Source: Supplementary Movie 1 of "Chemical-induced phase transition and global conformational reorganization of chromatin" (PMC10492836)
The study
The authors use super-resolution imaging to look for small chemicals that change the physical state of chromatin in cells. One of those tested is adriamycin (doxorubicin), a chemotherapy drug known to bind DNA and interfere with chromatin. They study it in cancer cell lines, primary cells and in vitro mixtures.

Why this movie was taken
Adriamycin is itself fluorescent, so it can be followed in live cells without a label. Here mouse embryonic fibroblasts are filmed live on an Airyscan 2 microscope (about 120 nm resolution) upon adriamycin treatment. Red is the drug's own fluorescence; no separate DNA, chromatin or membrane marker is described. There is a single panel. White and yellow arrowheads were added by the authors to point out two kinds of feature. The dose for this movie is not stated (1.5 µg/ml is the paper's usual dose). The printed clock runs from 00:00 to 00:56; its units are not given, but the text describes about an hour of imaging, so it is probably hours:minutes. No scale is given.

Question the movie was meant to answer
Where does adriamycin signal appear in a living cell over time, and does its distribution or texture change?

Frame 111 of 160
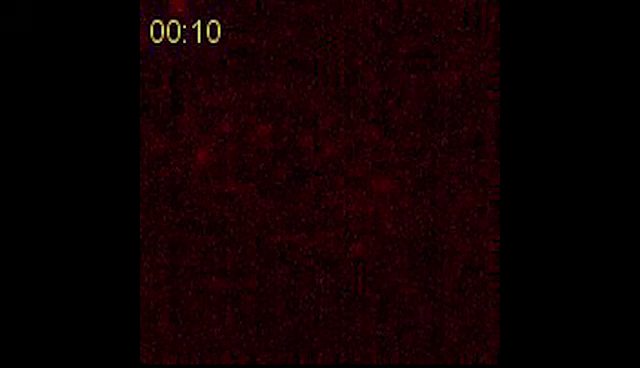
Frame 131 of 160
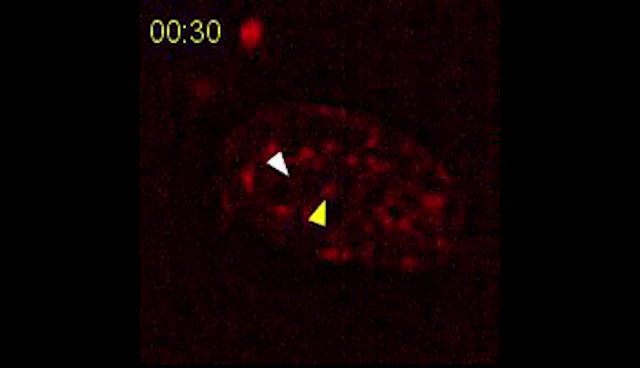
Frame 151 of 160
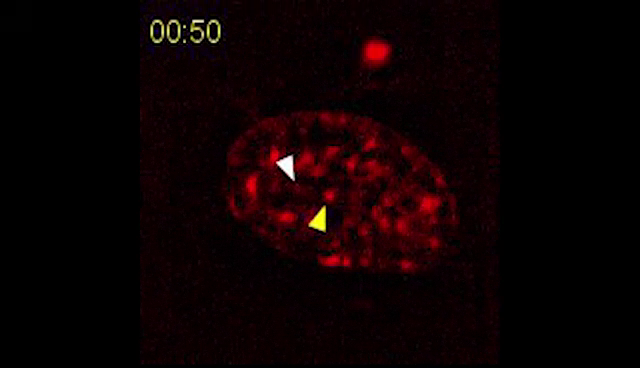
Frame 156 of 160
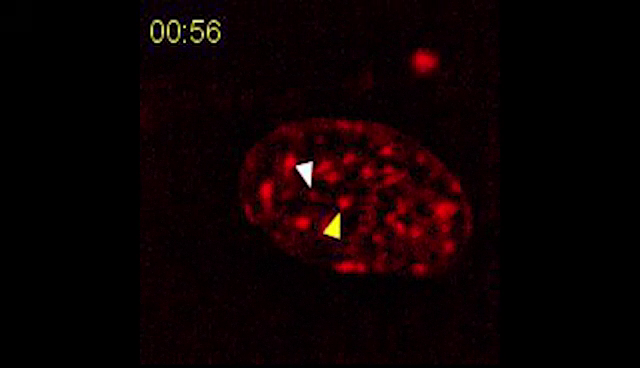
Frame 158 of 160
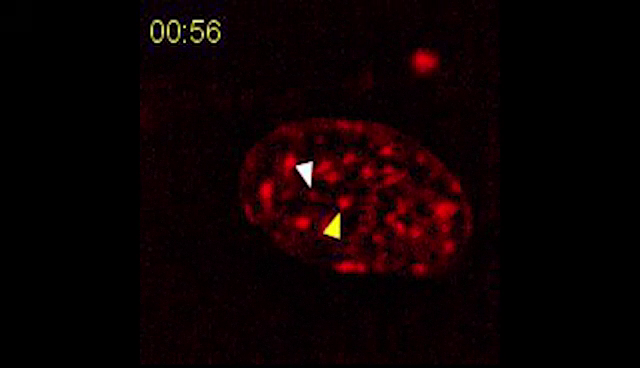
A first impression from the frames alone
The extranuclear body switches from drifting with the nucleus to a steady glide past it. Seen: from 00:14 to about 00:24 the body and nucleus drift together with nearly constant spacing. Between 00:30 and 00:36 the nucleus steps slightly backward while the body keeps advancing. The body then passes along the nuclear edge on an almost straight path at a fairly constant relative speed until 00:56, covering roughly 0.7 of a nuclear length (read by eye). The notes give the independent motion but not this late start. Inference: the body is released from, or engages, something at about 00:30. If the nucleus is of ordinary fibroblast size, the speed is a fraction of a micrometre per minute. That is far slower than motor-driven vesicle runs and closer to actin flow, cell crawling or organelle drag. A piece of debris on a neighbouring moving surface is also possible.

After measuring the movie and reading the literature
Bright body outside nucleus begins gliding late
In one drug-treated mouse cell, a bright drug-coloured blob outside the nucleus first drifts along with it and then, from about 30 to 36 minutes, slides slowly past it, but nothing in the movie shows what the blob is or why it starts to move.

The tests that would settle the cause cannot be run on this file: there is no fixed substrate reference, transmitted light, organelle or actin marker, scale or untreated cell. What follows concerns one bright body in one of two cells.

Adriamycin glows red and fills fibroblast nuclei. In the second cell a round red body lies just outside the nucleus. The first reader saw it drift with the nucleus and then glide past. That holds. The segment has only twelve images, each repeated five times. I fitted the body and registered the nucleus separately. Up to 00:30 the body gains on the nucleus by roughly 1 px/min; afterwards by 6.4 to 5.5 px/min, straight to better than a pixel, covering 159 px or two thirds of a nuclear length. A bend at 00:30 fits far better than one line and survives dropped points and added noise. The nucleus does step back about 20 px between 00:30 and 00:36; its four quarters agree and known shifts are recovered.

The meaning is less clear. In the raw field the body does not accelerate at 00:30; the nucleus reverses. The body's field speed rises only after 00:36. A second, faint body slips past the nucleus by 28 px in the same interval, though its track is noisy. Cell 1's nucleus also steps back a little then. So a stage or nuclear jump is probably mixed into the onset. It is not everything: the distance between the two bodies, which no stage shift can alter, grew slowly from 60 to 74 px and then faster to 136 px, with its best bend at 00:36. Some real relative motion began at 00:30-00:36.

"Released or engaged" is untested. The body brightens across the change, which could be focus, height or uptake. Assuming a 20 um nucleus, net speed is about 0.5 um/min, slower than beads carried by lamellipodial actin, but 4-6 min sampling hides short motor runs. Debris, a large endosome or an object in an adjoining cell is enough.

In cell 1 a smaller body also slips late, but in the opposite direction, and about a third of that is nuclear rotation. Movie 2 is too short and has no such body.

The paper's passages and movie descriptions discuss only nuclear signal; Fig. 2a contains an unmentioned outside blob. The nearest paper I opened, PMC5299216, already shows steady transport of objects on fibroblasts. What remains is one unidentified body's time course: real, ordinary in kind and of little leverage.

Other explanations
1. The body is released from, or engages, a moving structure at about 00:30 (first reader; 15%). For: strong hinge and straight, nearly steady path; body-to-body spacing also changes. Against: a second body slips in the same interval, raw body speed rises only after 00:36, body-to-body hinge favours 00:36, no marker.
2. The nucleus alone is repositioned at 00:30-00:36 (about 5% alone; it may be part of the best account). For: two bodies slip +28 and +39 px as it steps -20. Against: relative motion continues for 20 min while the nucleus goes forward; body-body spacing changes.
3. Tracking swap between an early dim and a later bright object (about 5%). For: dim, edge-cut, clock-covered early images; brightness rise. Against: continuous field positions and similar field speed over 00:10-00:36.
4. Pure stage or registration artefact (<5%). Against: cancels in relative tracks; four nuclear blocks agree; known shifts recovered.
5. Nuclear rotation: excluded for cell 2 after 00:20 (within about 1-2 degrees), but explains about a third of the cell 1 slip.
6. Lamellipodial actin flow: a subtype of 1. Published bead speed 46.6 nm/s (2.8 um/min, PMC5299216) is about six times the assumed-scale speed; slower lamellar flow or crawling stays open.

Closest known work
Nearest, opened: PMC5299216: 1 um beads on Swiss 3T3 fibroblasts move steadily towards the nucleus with actin flow, 46.6 +/- 23.3 nm/s. Same: micrometre-scale object moving steadily on a fibroblast. Differs: attached bead at the lamellipodium, known scale, faster, no drug, no late start.
PMC8043254 (opened): fibroblast nuclei move relative to the cytoplasm by actin flow through TAN lines. Same: nucleus moving against its surroundings. Differs: stimulated wound-edge cells, no drug body.
PMC5043608 (opened): doxorubicin and lysosomes in the perinuclear region of resistant MCF-7 cells. Same: drug outside the nucleus. Differs: no motion, resistant cancer cells.
PMC5008400 (abstract only): doxorubicin in late endosomes at 4 h in ATP7B cells; no tracking described.
Left as new: only the time course of one unidentified body; no paper found describes it.

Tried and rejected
Constant relative speed from first appearance: rejected (sse 3101 against 34; robust to dropping points and 5 px noise). Rigid stage shift as whole cause: rejected by relative and body-to-body distances. Rounded clock causing false speed changes: rejected. Misregistration at the jump: rejected. "Spacing of the two bodies flat, then triples": withdrawn, flat only in x; full distance grew 60 to 74 px first and then rose 1.8-fold. Cell 1 as a full repeat: weakened by the rotation correction. Sharpness as focus test: inconclusive. Neighbour-nucleus strip in cell 1 as fixed reference: weak matches, ncc 0.36-0.77. Movie 2 as a speed control: nucleus and outside patches move alike within 3 px, but over too short a time and without such a body. Fig. 2a scale bar as movie scale: not usable, it would make the nucleus over 40 um wide by eye.

